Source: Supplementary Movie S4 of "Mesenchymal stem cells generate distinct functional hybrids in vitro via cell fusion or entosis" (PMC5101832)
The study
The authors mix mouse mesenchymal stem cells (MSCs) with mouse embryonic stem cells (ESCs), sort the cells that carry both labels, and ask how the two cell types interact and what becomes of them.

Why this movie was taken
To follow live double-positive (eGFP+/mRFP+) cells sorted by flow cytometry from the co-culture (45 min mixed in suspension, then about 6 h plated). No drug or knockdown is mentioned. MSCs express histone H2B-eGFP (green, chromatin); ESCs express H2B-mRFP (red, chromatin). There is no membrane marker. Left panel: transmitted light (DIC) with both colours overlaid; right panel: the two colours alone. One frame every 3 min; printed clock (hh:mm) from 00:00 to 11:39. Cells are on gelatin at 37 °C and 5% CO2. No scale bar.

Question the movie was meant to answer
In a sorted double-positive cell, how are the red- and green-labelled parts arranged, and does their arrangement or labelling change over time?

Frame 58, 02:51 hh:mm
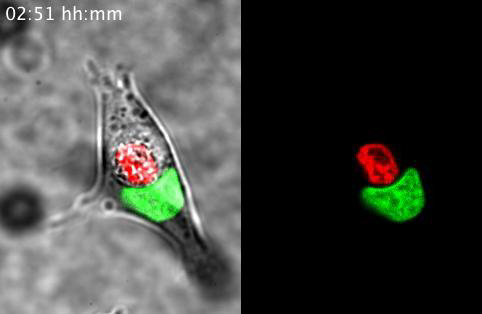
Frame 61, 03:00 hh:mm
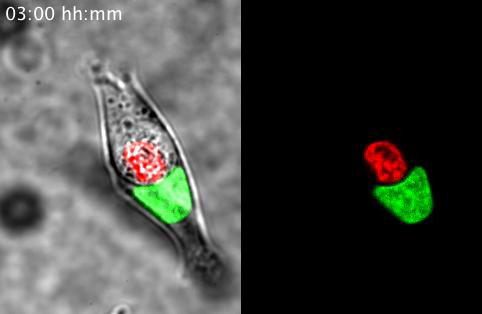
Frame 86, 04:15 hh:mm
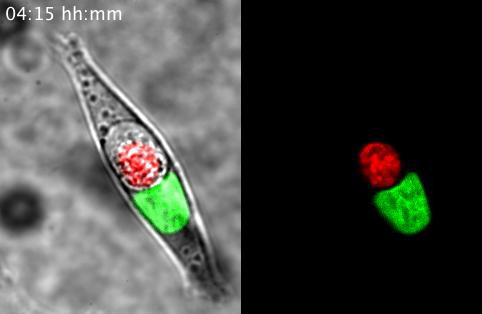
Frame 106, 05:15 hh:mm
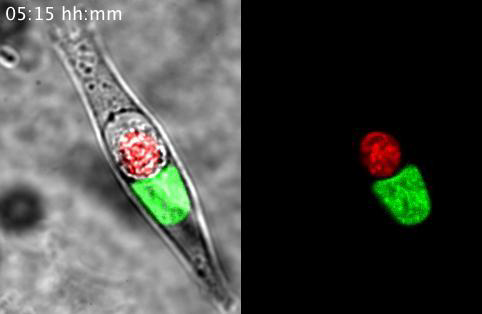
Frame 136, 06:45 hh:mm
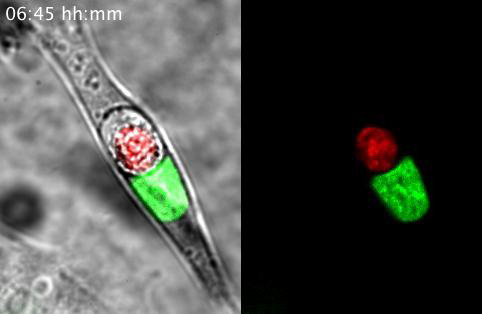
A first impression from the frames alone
The ESC nucleus rounds, dims and apparently stops turning between about 03:00 and 04:15, without condensing. Seen: until 03:00 the ESC chromatin is bright and bean-shaped, has one large H2B-poor region, and turns by tens of degrees on its own. By 03:39-03:57 it is rounder, looks broader and dimmer, and the large H2B-poor region is gone. A curved dark band at the pole away from the MSC nucleus then keeps nearly the same position from 04:15 to 06:45, which suggests that turning has largely stopped. The sharp oval rim around the ESC appears in the same window (from about 03:36). Inference: this may be a change of state in the ESC, such as nuclear swelling with nucleolar loss during a non-apoptotic death, or loss of the cytoskeletal forces that turned the nucleus. It comes more than 3 h before the compartment shrinks. Alternatives are tilt, a focus change, or mechanical confinement as the host becomes a tense spindle.

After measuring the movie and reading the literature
Swallowed stem cell's nucleus rounds and stops moving
In one filmed cell, the nucleus of a stem cell enclosed in another cell rounds up and then stays still for hours before its compartment shrinks; a similar stilling without the swelling is seen in one of four other enclosed cells measured, and whether it means dying or just being held still is untested.

The deciding tests are missing: the movie is one plane, with no viability, membrane or nucleolar reporter. So neither swelling nor death can be shown.

A mouse embryonic stem cell (ESC) sits in a vacuole inside a mesenchymal stem cell (MSC). The first reader proposed that between 03:00 and 04:15 its nucleus rounds, dims, loses its H2B-poor region and stops turning.

In this one cell most of that is real. Axis ratio rises from about 0.71 to 0.83 and area by nearly a fifth. The H2B-poor hole narrows to a slit at the far pole. RMS 12-min turning falls from 16 to 2.7 degrees. With the radial profile removed, the 60-min chromatin correlation goes from 0.65-0.70 to 0.90 and stays there, while a rotated null stays at 0.31-0.48.

Three points need correction. Red rises until about 03:30 and only then falls, and it also halves in a living ESC (S8), so dimming says little. Until about 01:45 the nucleus mostly follows the rolling pair. And the host's own nucleus steadies at the same time.

In other movies, 1 of 4 measured enclosed ESCs shows the step to stillness. That is S7, labelled cell death: correlation 0.52 to 0.83 at about 2.4 h, with coarser DIC nuclear texture, about 6 h before a refractile rim. There the host does not steady with it, which favours an ESC-specific change. But S7 shows no area rise, so the full S4 event repeats in 0 of 4. S3 lower stays mobile until it condenses; S3 upper is fairly stable and does not collapse; and S8, which escapes alive, reaches 0.73 late, overlapping the S7 range. S4 lacks the DIC step.

I favour a last roll or tilt followed by confinement in a settled host (about 50%), with an ESC state change a close rival (35-40%).

The source text passages, Figs 2 and 3 and supplement pages 16-17 report vacuoles and fates but no nuclear dynamics. Cessation of movement already times inner-cell death elsewhere, and nucleolar disappearance is a described stage, though with an irregular, condensing nucleus. What may remain new is narrow: chromatin stilling hours before visible change, in two ESCs, cause untested.

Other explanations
1. ESC change of state (metabolic arrest or non-apoptotic entotic death) near 03:00, about 35-40%. For: S7, called cell death by the authors, steadies at about 2.4 h together with coarser DIC nuclear texture (29-32 to 46), about 6 h before a refractile rim at about 8.5 h; the S4 ESC later shrinks without condensing. Against: no DIC step in S4, where coarse texture is there from frame 1; no area rise in S7; S3 lower condenses without steadying first; S3 upper is fairly stable and does not collapse within the film; the living S8 cell reaches 0.73 (0.55-0.79) late, overlapping the 'frozen' range of S7 (0.66-0.93); red also halves in living S8.
2. Pure focus change, about 7%. For: red band-pass contrast falls 0.243 to 0.155. Against: the MSC nucleus keeps its contrast (0.145, 0.148, 0.127) and the hole closes gradually.
3. Bleaching, for the later dimming only: plausible, since red halves in living S8 too. It does not explain rounding, arrest or the plateau after 08:00.
4. Display, saturation or segmentation effect, about 3%: shape and rotation changes are visible by eye.

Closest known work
Nearest: PMC7822940 (opened, passages): in cell-in-cell structures, inner-cell death is timed by a broken membrane or cessation of cell movement, with a vacuolar pH fall. Same idea that stillness marks inner-cell death. Left as new: only that stillness is seen in the chromatin pattern, here in 2 ESCs, hours before visible rim or shrinkage, with death unproven in S4.
PMC5101832 (opened, source): same cells and fates; no nuclear dynamics in the parts read.
PMC5624876 (opened, passages): five entosis stages in A431/MCF7; nucleoli become less visible then disappear, but nuclei become irregular and condense; hourly imaging.
PMC4635527 (opened, passages): ischaemia and ATP depletion compact chromatin with voids, H2B not displaced; a conceivable mechanism for the S7 texture, not tested here.
PMC11059358, PMC9102690, PMC10787830: seen in searches, not opened.

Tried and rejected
Duplicate frames (none). Global focus loss (MSC contrast steady). Rotation as purely the ESC's own (rejected before 01:45). Dimming as part of rounding (rejected) or as a sign of dying (rejected, living S8 also halves). DIC coarsening as a marker in S4 (no step). The simple texture correlation as sufficient (null up to 0.80), replaced by radial-profile-removed correlation with a null. The full rounding-plus-arrest event as a repeat in S7 (area does not rise). A check tracking of S4 and S8 failed from wrong start coordinates and was repeated in checks. S3 values after about 9.3 h in checks are a tracking switch or the condensation and were not used. MSC orientation after about 3.2 h is unreliable because its axis is poorly defined.

